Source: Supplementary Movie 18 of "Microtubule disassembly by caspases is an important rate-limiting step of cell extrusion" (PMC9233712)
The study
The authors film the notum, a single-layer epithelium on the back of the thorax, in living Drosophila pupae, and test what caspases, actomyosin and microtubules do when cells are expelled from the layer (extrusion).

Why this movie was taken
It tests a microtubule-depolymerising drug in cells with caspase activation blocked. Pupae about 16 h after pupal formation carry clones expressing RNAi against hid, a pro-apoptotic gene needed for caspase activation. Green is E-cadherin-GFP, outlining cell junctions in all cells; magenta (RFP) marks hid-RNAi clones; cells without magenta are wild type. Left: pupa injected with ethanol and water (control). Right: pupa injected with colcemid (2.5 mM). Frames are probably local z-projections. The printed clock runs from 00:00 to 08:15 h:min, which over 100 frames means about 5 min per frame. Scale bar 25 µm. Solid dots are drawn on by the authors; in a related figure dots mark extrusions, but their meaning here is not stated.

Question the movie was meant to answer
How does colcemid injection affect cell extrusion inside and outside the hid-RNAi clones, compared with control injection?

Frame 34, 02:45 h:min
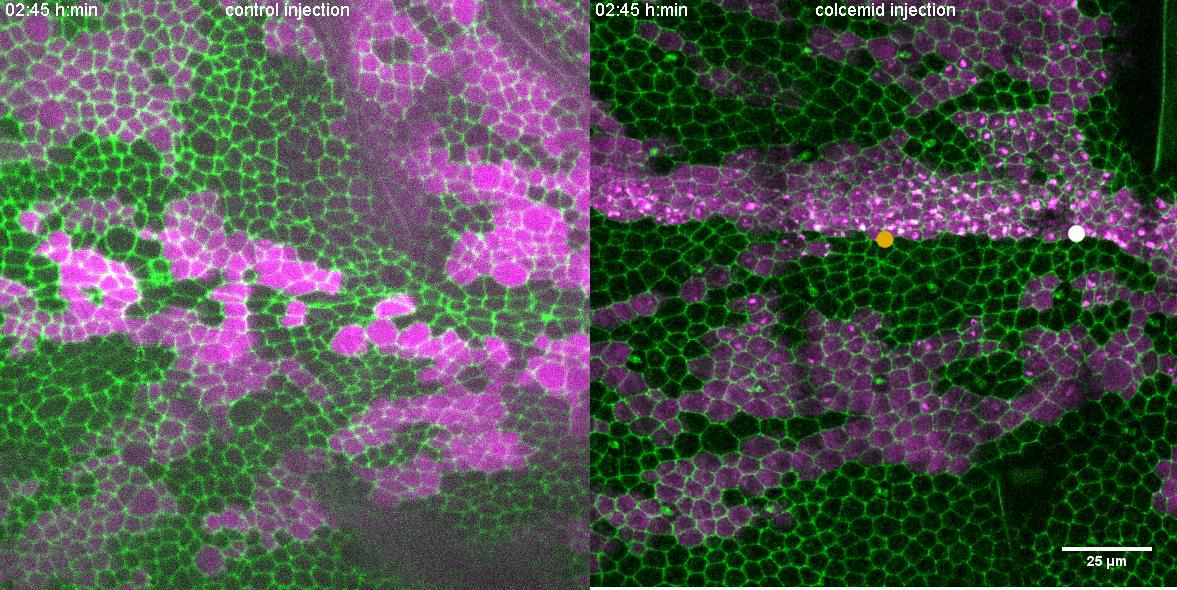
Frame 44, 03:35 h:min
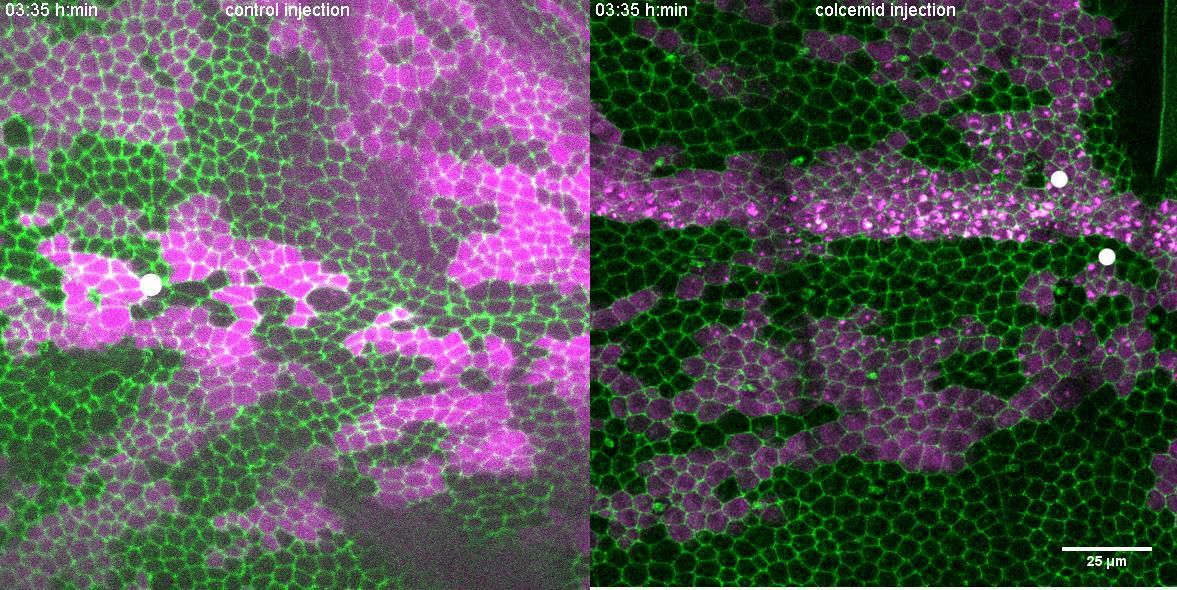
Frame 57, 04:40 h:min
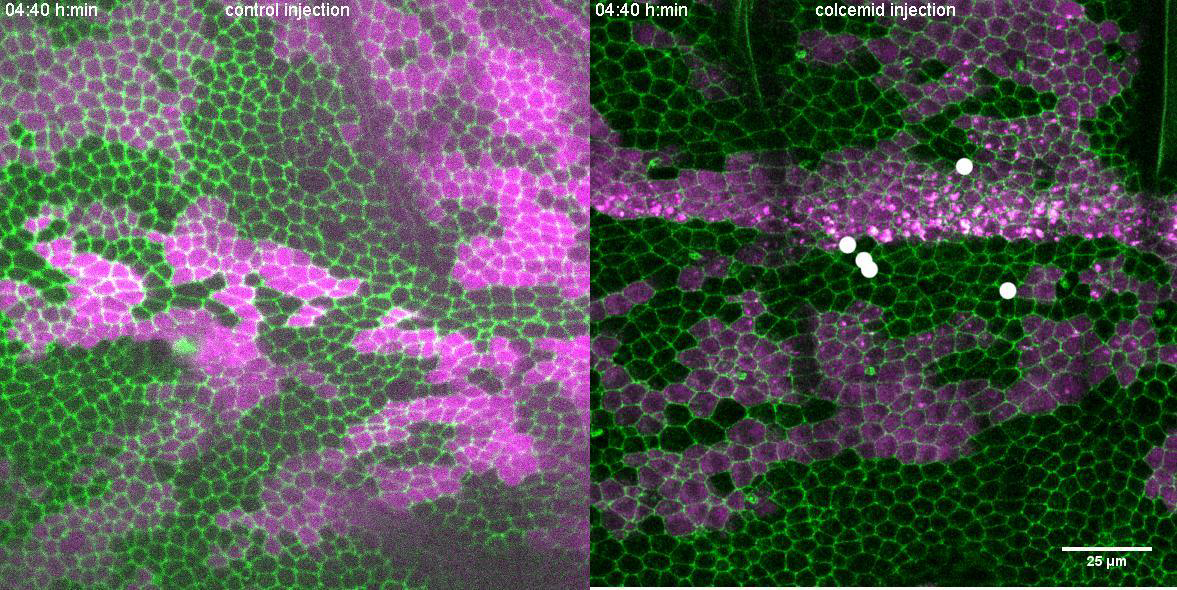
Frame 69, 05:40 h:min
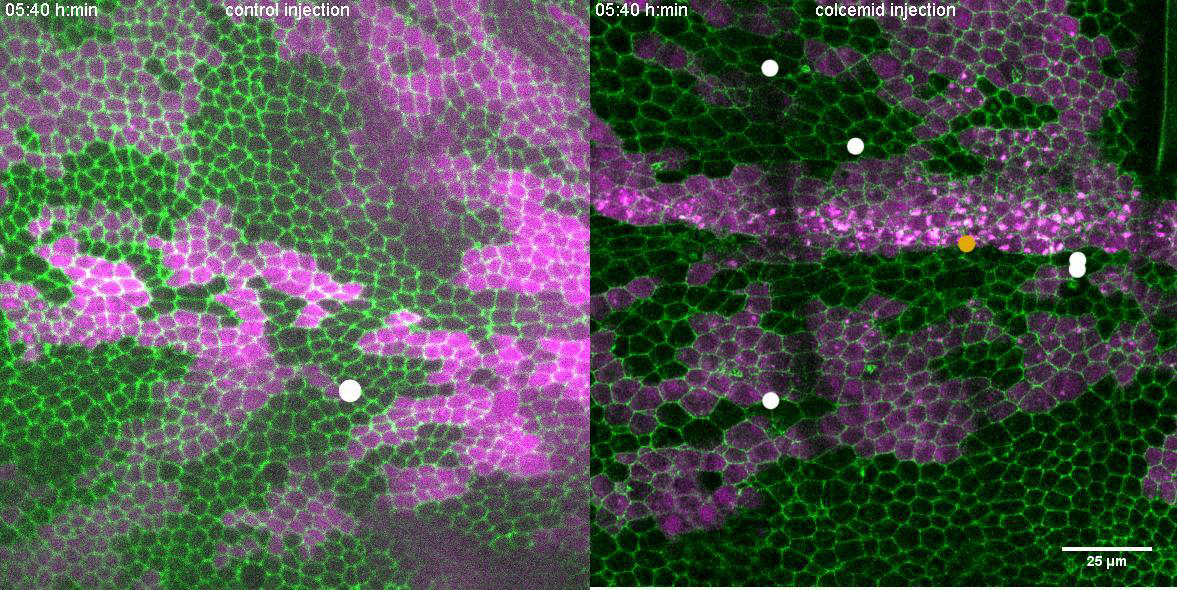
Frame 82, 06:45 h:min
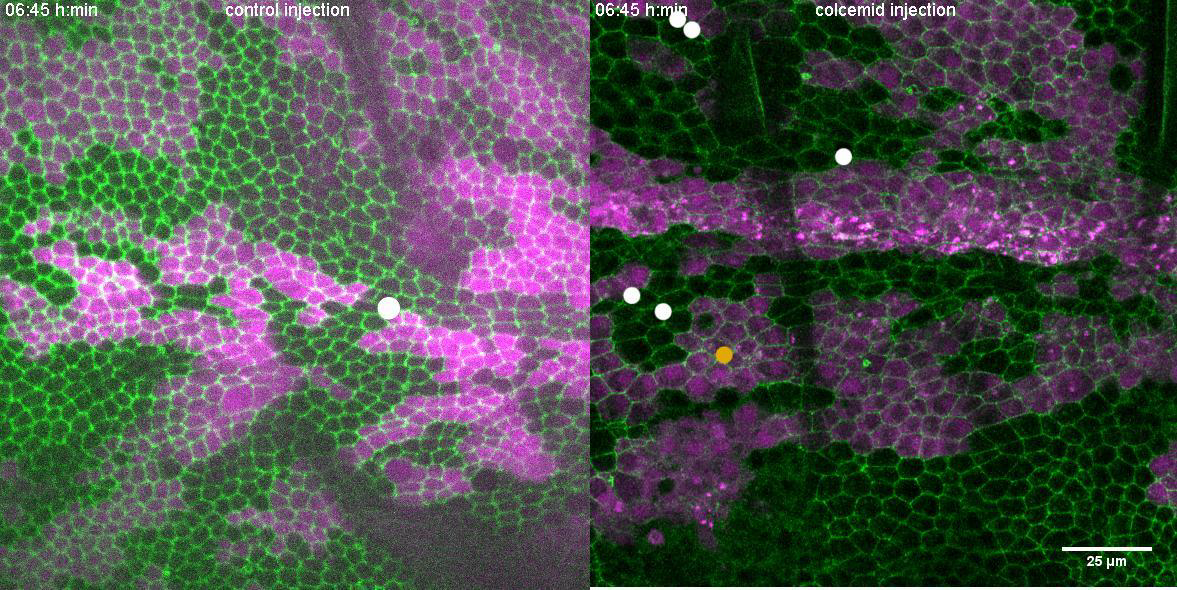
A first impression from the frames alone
Caspase-blocked cells are lost repeatedly after colcemid, including from clones with broad apices. Frames: if second-colour dots mark hid-RNAi extrusions, about 42 follow colcemid against 3 in the control. The first cases cluster in the crowded band. From 04:45 and especially 05:55 they also occur in clones with larger apices, and a traceable apex closes just before the 04:45 dot. Established: hid normally acts upstream of caspase activation in this tissue. Inference: microtubule loss may replace a step that caspases normally trigger, without initial crowding being the only cause. Each condition is one pupa, dot meaning is inferred, and knockdown may be incomplete.

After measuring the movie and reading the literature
Microtubule drug lets death-blocked cells leave
After a microtubule-dissolving drug, 42 extrusions were marked among about 445 death-blocked fly skin cells against 3 of about 336 in the control pupa, a result the source paper already reports; 33 of the 42 lie in one crowded band, and the excess outside it is not clear in this movie alone.

Flies remove surplus cells from the epithelium of the back after caspases are activated. Depleting hid nearly stops this. The movie asks whether dissolving microtubules lets hid-depleted cells leave.

It does, and the paper says so. I count 42 marked extrusions in clones after colcemid and 3 in the control, unchanged by detector settings. The legend confirms that orange means inside a clone. Against segmented clone cells this is 42/445 versus 3/336, in one pupa each. The paper pools 3 and 4 pupae and obtains about 12% versus 0.5% (Fig. 6g).

The claim about clones with broad apices is weaker. Only nine of the 42 events lie outside the compact band: 9/296, against 33/149 inside. Nine of 296 is not clearly more than 3 of 336 in the control (p = 0.08). The paper's own map of what appears to be the same pupa shows more, about 14 of 46 by eye, and I cannot explain the difference. So losses outside the band occur, but in this movie alone their excess is uncertain. Crowding or midline position matters; which of them is untested.

Some identities are doubtful. Among all 15 orange events near a clone edge, three, perhaps four, have a closing apex that looks RFP-poor. The authors assigned clone membership automatically from an RFP mask. Edge events are not over-represented, so this does not account for the rise. The 04:45 cell does close onto its dot, at an edge.

My automatic closure test failed on its positive control and supports nothing. The extrusions rest on manual marks and on viewing single cells.

Whether microtubule loss replaces a caspase-triggered step cannot be seen in this movie, which images neither. Elsewhere in the paper it is partly supported: EB1 comets vanish after injection (Fig. 5c), myosin does not change significantly (Supp. Fig. 6e), p35-protected cells constrict faster in colcemid, and 21 of 38 hid-RNAi extrusions lack the caspase signal (Fig. 6j). The other 17 show it, which is partly the refutation the first reader set. Wild-type extrusion also doubles, so the drug acts generally.

The authors propose that without microtubules apical area fluctuates and cells collapse spontaneously. More collapse where cells are compressed would fit, but that is my inference.

The finding is real in outline, already published with its caspase test, and not new. What remains is a positional split from one pupa, to be tested in several pupae with the midline marked.

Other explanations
1. Incomplete knockdown with residual caspase killing. For: 17 of 38 GC3Ai-positive (Fig. 6j). Against: 21 of 38 negative; p35 result. Contributor likely; sole cause about 10%.
2. Wild-type edge cells scored as clone cells. For: automatic RFP-mask assignment; 3, perhaps 4, of 15 edge events look RFP-poor. Against: orange dots not enriched at edges (15/42 = 36% versus 39% of hid cells). Real for a few events (about 80%), cannot give 42 versus 3 (under 5%).
3. General drug damage or mitotic arrest. For: late rise; wild type also affected; authors end analysis before the tissue is 'severely affected'; blurred regions at lower left late. Against: clonal Spastin raises extrusion without injection (Fig. 6c,d). Contributor about 35%.
4. Crowding or midline position alone. For: 22% versus 3%, and no significant excess outside the band here (p = 0.08). Against: control hid clones along the midline give few orange dots; Fig. 6e shows about 14 outside the band. The pupae differ in clone placement, so a band-matched control rate was not measured. As sole cause about 10%; as modulator about 75%.

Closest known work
PMC9233712 (source, opened) is the nearest: same result, same movie, pooled pupae, caspase reporter, p35. Left as new: only a numeric band/elsewhere split in one pupa and 3-4 questionable edge identities.
PMC12402285 (opened, keyword passages): in amnioserosa, Diap1, p35 or RHG miRNA prevent all delaminations; same caspase requirement, different tissue, no microtubule passage returned.
Abstract openings only, not opened: PMC12992536 (notum midline compression promotes elimination), PMC13687027 (spatial domains of caspase sensitivity in notum), PMC4064686 (microtubule loss blocks apical constriction in salivary placode, opposite direction). No other colcemid plus caspase-block extrusion paper appeared in six searches.

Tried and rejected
Automatic closure measure: failed on the white-dot positive control, uninformative. Missed dots as reason for the 42 versus about 46 mismatch with Fig. 6e: rejected, looser detection finds none; the cause is unknown. Edge enrichment of orange dots: absent. Band result as an effect of chosen limits: rejected. Excess outside the band against control: not significant in the movie, 9/296 versus 3/336. Band-first timing overall: medians 79 and 82, no clear order. My earlier 'three of five' edge cells were chosen because they looked suspicious; the full set of 15 replaces it. Published correction exists, not found by search, not read.

